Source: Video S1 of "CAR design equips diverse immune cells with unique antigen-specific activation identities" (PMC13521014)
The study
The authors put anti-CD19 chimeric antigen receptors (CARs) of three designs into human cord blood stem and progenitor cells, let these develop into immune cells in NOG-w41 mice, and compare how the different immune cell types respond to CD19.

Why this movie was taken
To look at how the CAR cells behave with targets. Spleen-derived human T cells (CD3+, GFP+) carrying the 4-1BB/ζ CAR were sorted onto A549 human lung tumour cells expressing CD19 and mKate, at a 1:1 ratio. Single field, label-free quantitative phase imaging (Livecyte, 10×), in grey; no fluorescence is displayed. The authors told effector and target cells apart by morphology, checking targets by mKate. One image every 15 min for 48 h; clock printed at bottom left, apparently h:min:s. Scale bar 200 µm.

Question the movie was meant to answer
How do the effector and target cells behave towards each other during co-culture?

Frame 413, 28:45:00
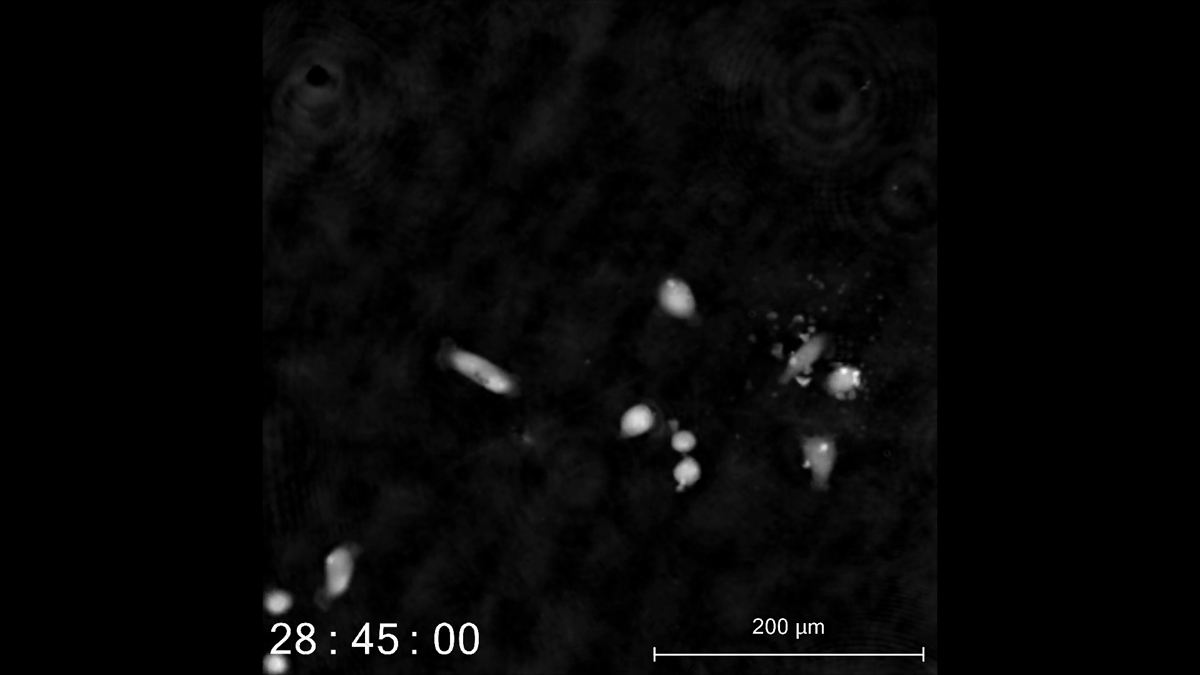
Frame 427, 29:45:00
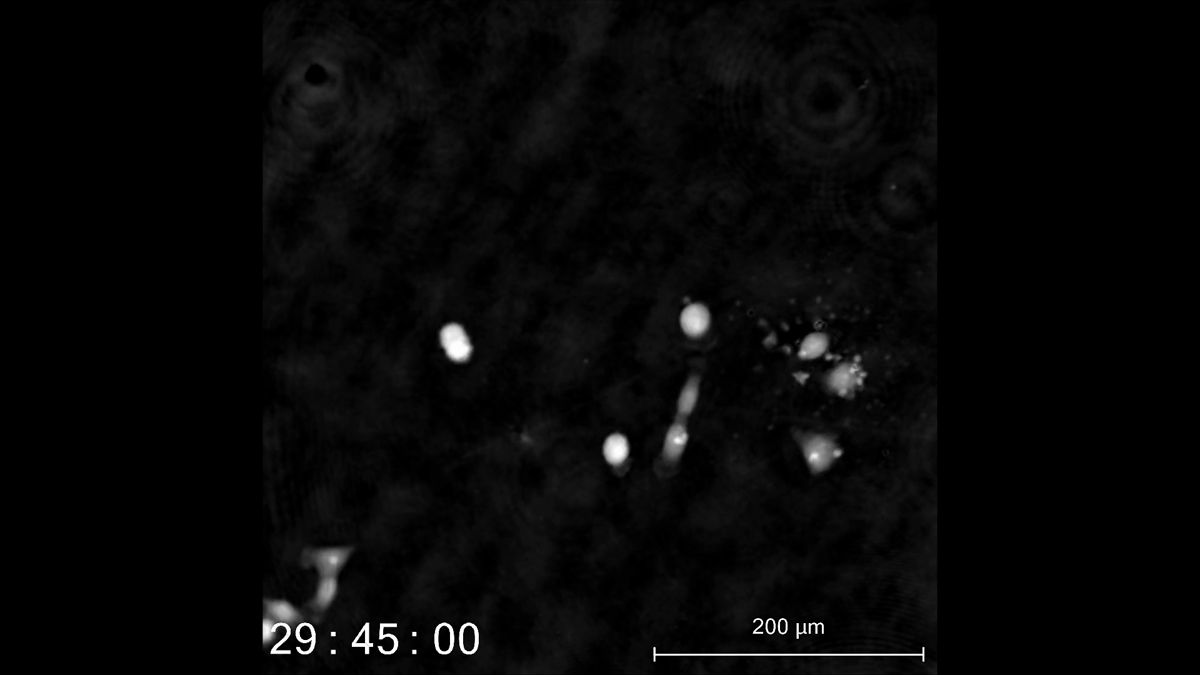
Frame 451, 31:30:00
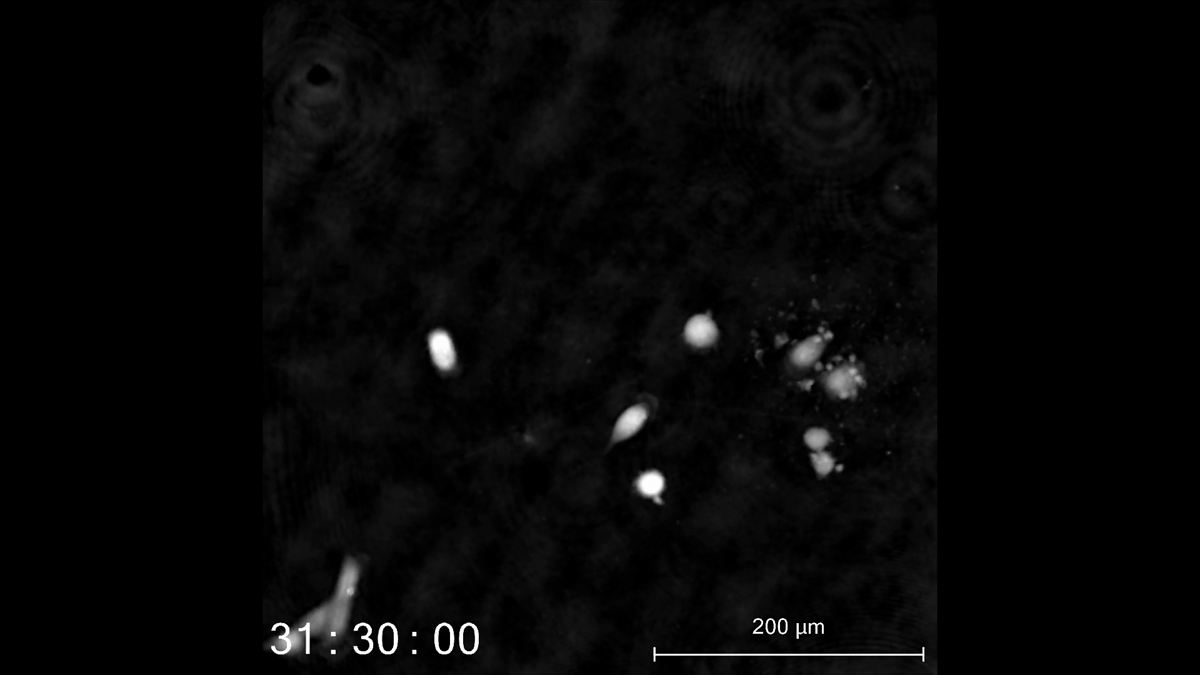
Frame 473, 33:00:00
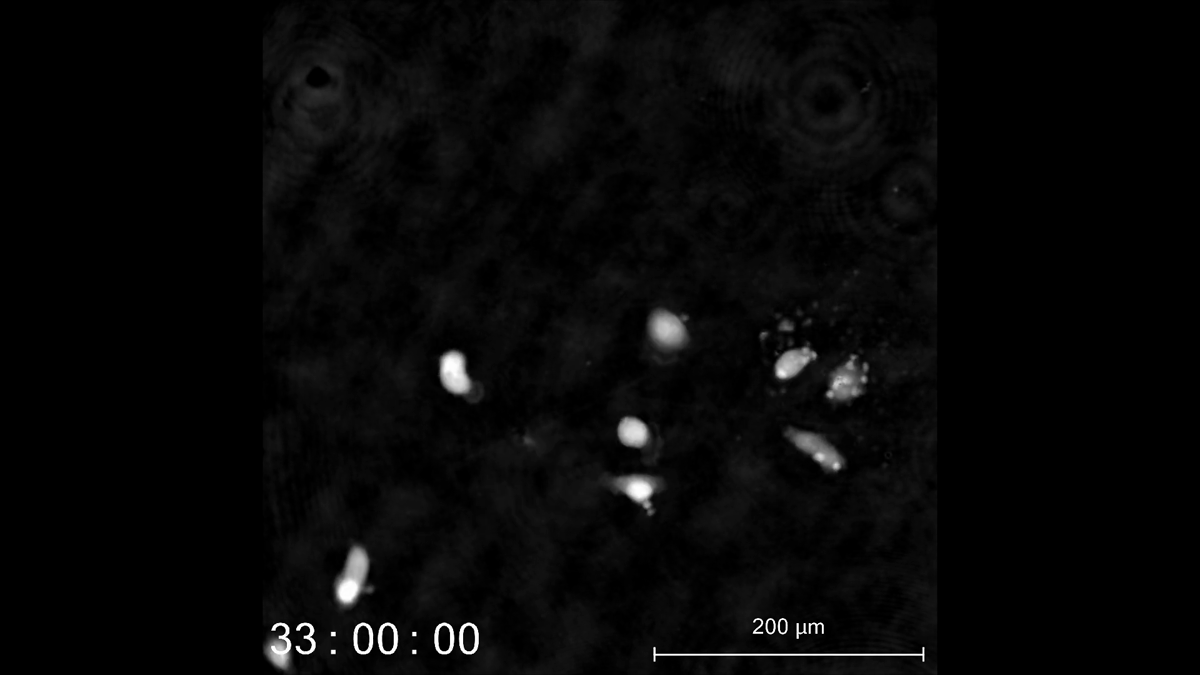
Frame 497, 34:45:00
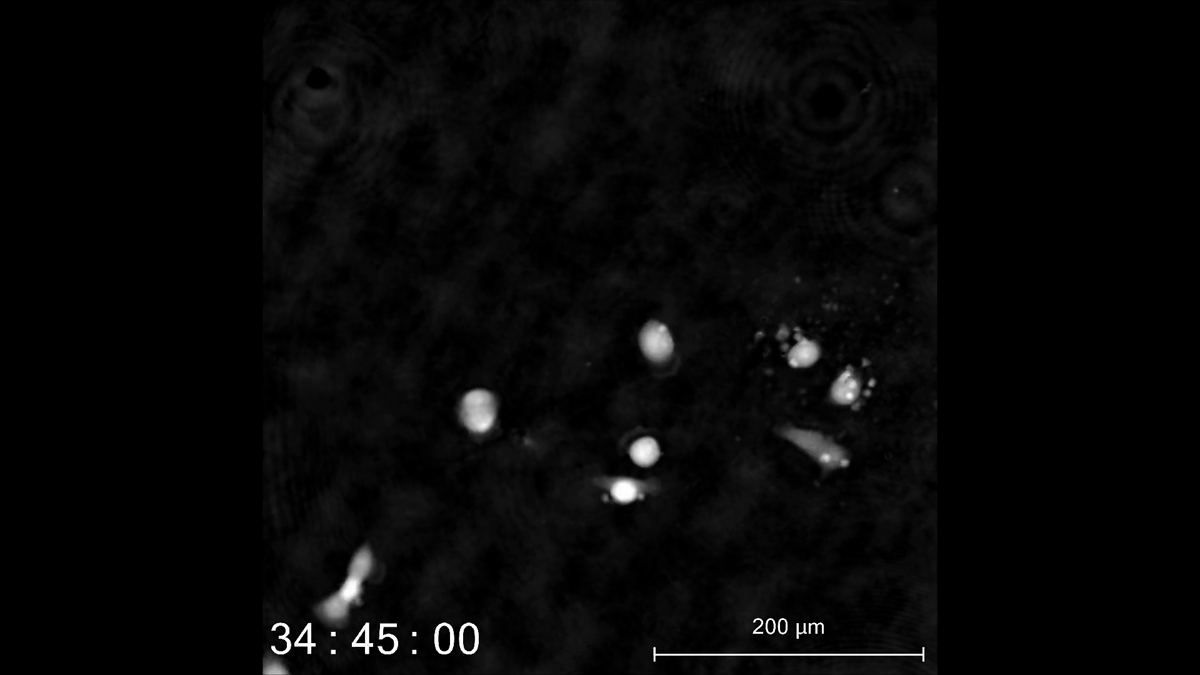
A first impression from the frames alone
Merged sister cells are split hours later by crawling, without a second rounding, across several strands. Frames: two smooth bodies at 28:45 stretch on a neck, become one compact outline by 30:15, and share one broad, thin sheet by 39:30. They are then drawn into two lobes joined by more than one fine strand at 41:00 and are free by 42:00. No spherical stage precedes the split, and the lower-right pair also parts only after about 15 h. Knowledge: a normal midbody is a single bridge, and traction can split binucleate cells outside mitosis (cytofission). Inference: several parallel strands across a wide front look more like tearing of shared cytoplasm or pulled adhesions than delayed cutting of one midbody. If so, these tumour cells may rescue failed cytokinesis by migration. Overlapping but separate sisters remain the main alternative.

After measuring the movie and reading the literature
Daughter tumour cells overlap, then crawl apart hours later
In one dividing tumour cell, the two daughters came back into one outline for about ten hours and then crawled apart with roughly the same unequal size split as at birth, which fits two overlapping cells better than one fused cell torn in two, though no membrane label was there to prove it.

The tests that would decide this, whether a membrane lies between the sisters and whether cytoplasm is exchanged, cannot be run on unlabelled frames. What follows weighs one informative pair.

When a tumour cell divides, its daughters normally part over one thin bridge. The first reader saw a pair that seemed to fuse again and later be torn apart by crawling, and proposed rescue of failed cytokinesis.

The shapes are largely real. Cell D cleaves at 28:45; its daughters stretch on a neck, touch at 30:00 and form one outline by 30:30. It spreads after 38:15, resolves into a spindle and a triangle from 40:45, and these are free by 42:00 without rounding. Of five divisions followed, three returned to one outline and two drew apart within about two hours; parallel strands appeared in one of five.

Two details change the reading. The broad sheet at 39:30 includes a third cell, a daughter of another division, which leaves at 40:45. And one strand at 41:30 runs from the spindle to that unrelated cell, so strands do not show shared cytoplasm.

The phase signal allows the suggested mass check. Mother, pair, outline and final two cells total 126, about 132, 134-146 and about 140. The larger daughter had 57-65% at birth and the larger cell 60-69% at parting. Overlapping cells would give this. It is one pair, the tightest early masks read 57-59%, and chance agreement is possible.

Stacking is seen more directly in the myeloid movie: when sisters merge there, area falls, the peak rises to clipping and the sum stays about level; another pair goes from one body to two in 30 minutes. In D, a dome rides on a flat skirt. Wells were U-bottomed, which may favour overlap; that is inference.

Against my reading, the sheet shows no internal boundary at 39:30-39:45; a dip appears only at 40:00. Debris does not follow the expected daughter. The left cell never separates, so failed cytokinesis there is open. The lower-right pair narrows to one thread, which suits a long-lived bridge.

Traction-driven parting and cytofission are already described. The source paper uses these movies only for binding: Figure 2G shows this field before the event and Figure S2f plots binding counts. I judge D to be ordinary overlap and crawling apart, about 70%; a membrane and nuclear label would settle it.

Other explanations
1. Late-stage bridge kept for hours, then broken by traction (about 15% for D; more plausible for the lower-right pair, which narrows to a single thread). For: known in fibroblasts. Against for D: parallel strands, one to a non-sister. Not testable without a midbody label.
2. Furrow regression to a binucleate cell, then cytofission (about 12%). For: smooth outline, no boundary in the sheet at 39:30, crawling split without rounding. Against: birth proportions roughly recovered; the furrow was deep at 28:45 (neck/lobe 0.23), and the paper opened reports regression only from early furrow stages and rare fission of binucleate cells. Not excluded.
3. Identity error, for example the spindle being U2 (about 3%). Against: spindle 88-92 against U2 about 60 before and after contact; three dividing cells give six bodies.
4. Splicing, or mass gained from a T cell: not supported by continuous frames and nearly flat mass.

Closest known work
Nearest: PMC5823655 (opened at passages): human fibroblasts stalled late in cytokinesis break the bridge hours later by migration; binucleate cells move as single units. Same: delayed parting by crawling. Differs: detached normal fibroblasts, labelled midbodies.
PMC9730121 (opened at passages): review of traction-driven rupture and cytofission, citing Choudhary 2013 (cells after failed cytokinesis split by opposite migration in G1, no midbody markers). This is the first reader's mechanism, already described. Choudhary 2013 was not found by search and not opened.
PMC4274116 (opened at passages): interferometry shows daughter mass asymmetry persists through cytokinesis, about 10% on average. Same: mass partition by phase. Differs: no re-merging, smaller asymmetry.
PMC5702049 (abstract only): in intestinal organoids 70% of sisters stay neighbours.
Left as new: only that one A549 pair kept a similar mass split across about ten hours in one outline; no new mechanism.

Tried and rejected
Peak brightness as a stacking test in the main movie: single rounded neighbours also clip at 255. Axis profile for a boundary in the sheet: none at 39:30-39:45, against my reading; dip only from 40:00. Waist of the lower-right pair from 32:00 to 39:00: mostly none, undecided. Its mass ratio: halves near equal, no power. Debris as lineage mark: inconsistent between birth and parting. Left cell mass (about 100 to about 210 with no further cleavage): fits a binucleate cell or two stuck sisters, undecided. Loose masks at 28:45-29:00: contaminated by the neighbour; tight masks give 0.57-0.59, a weaker match.

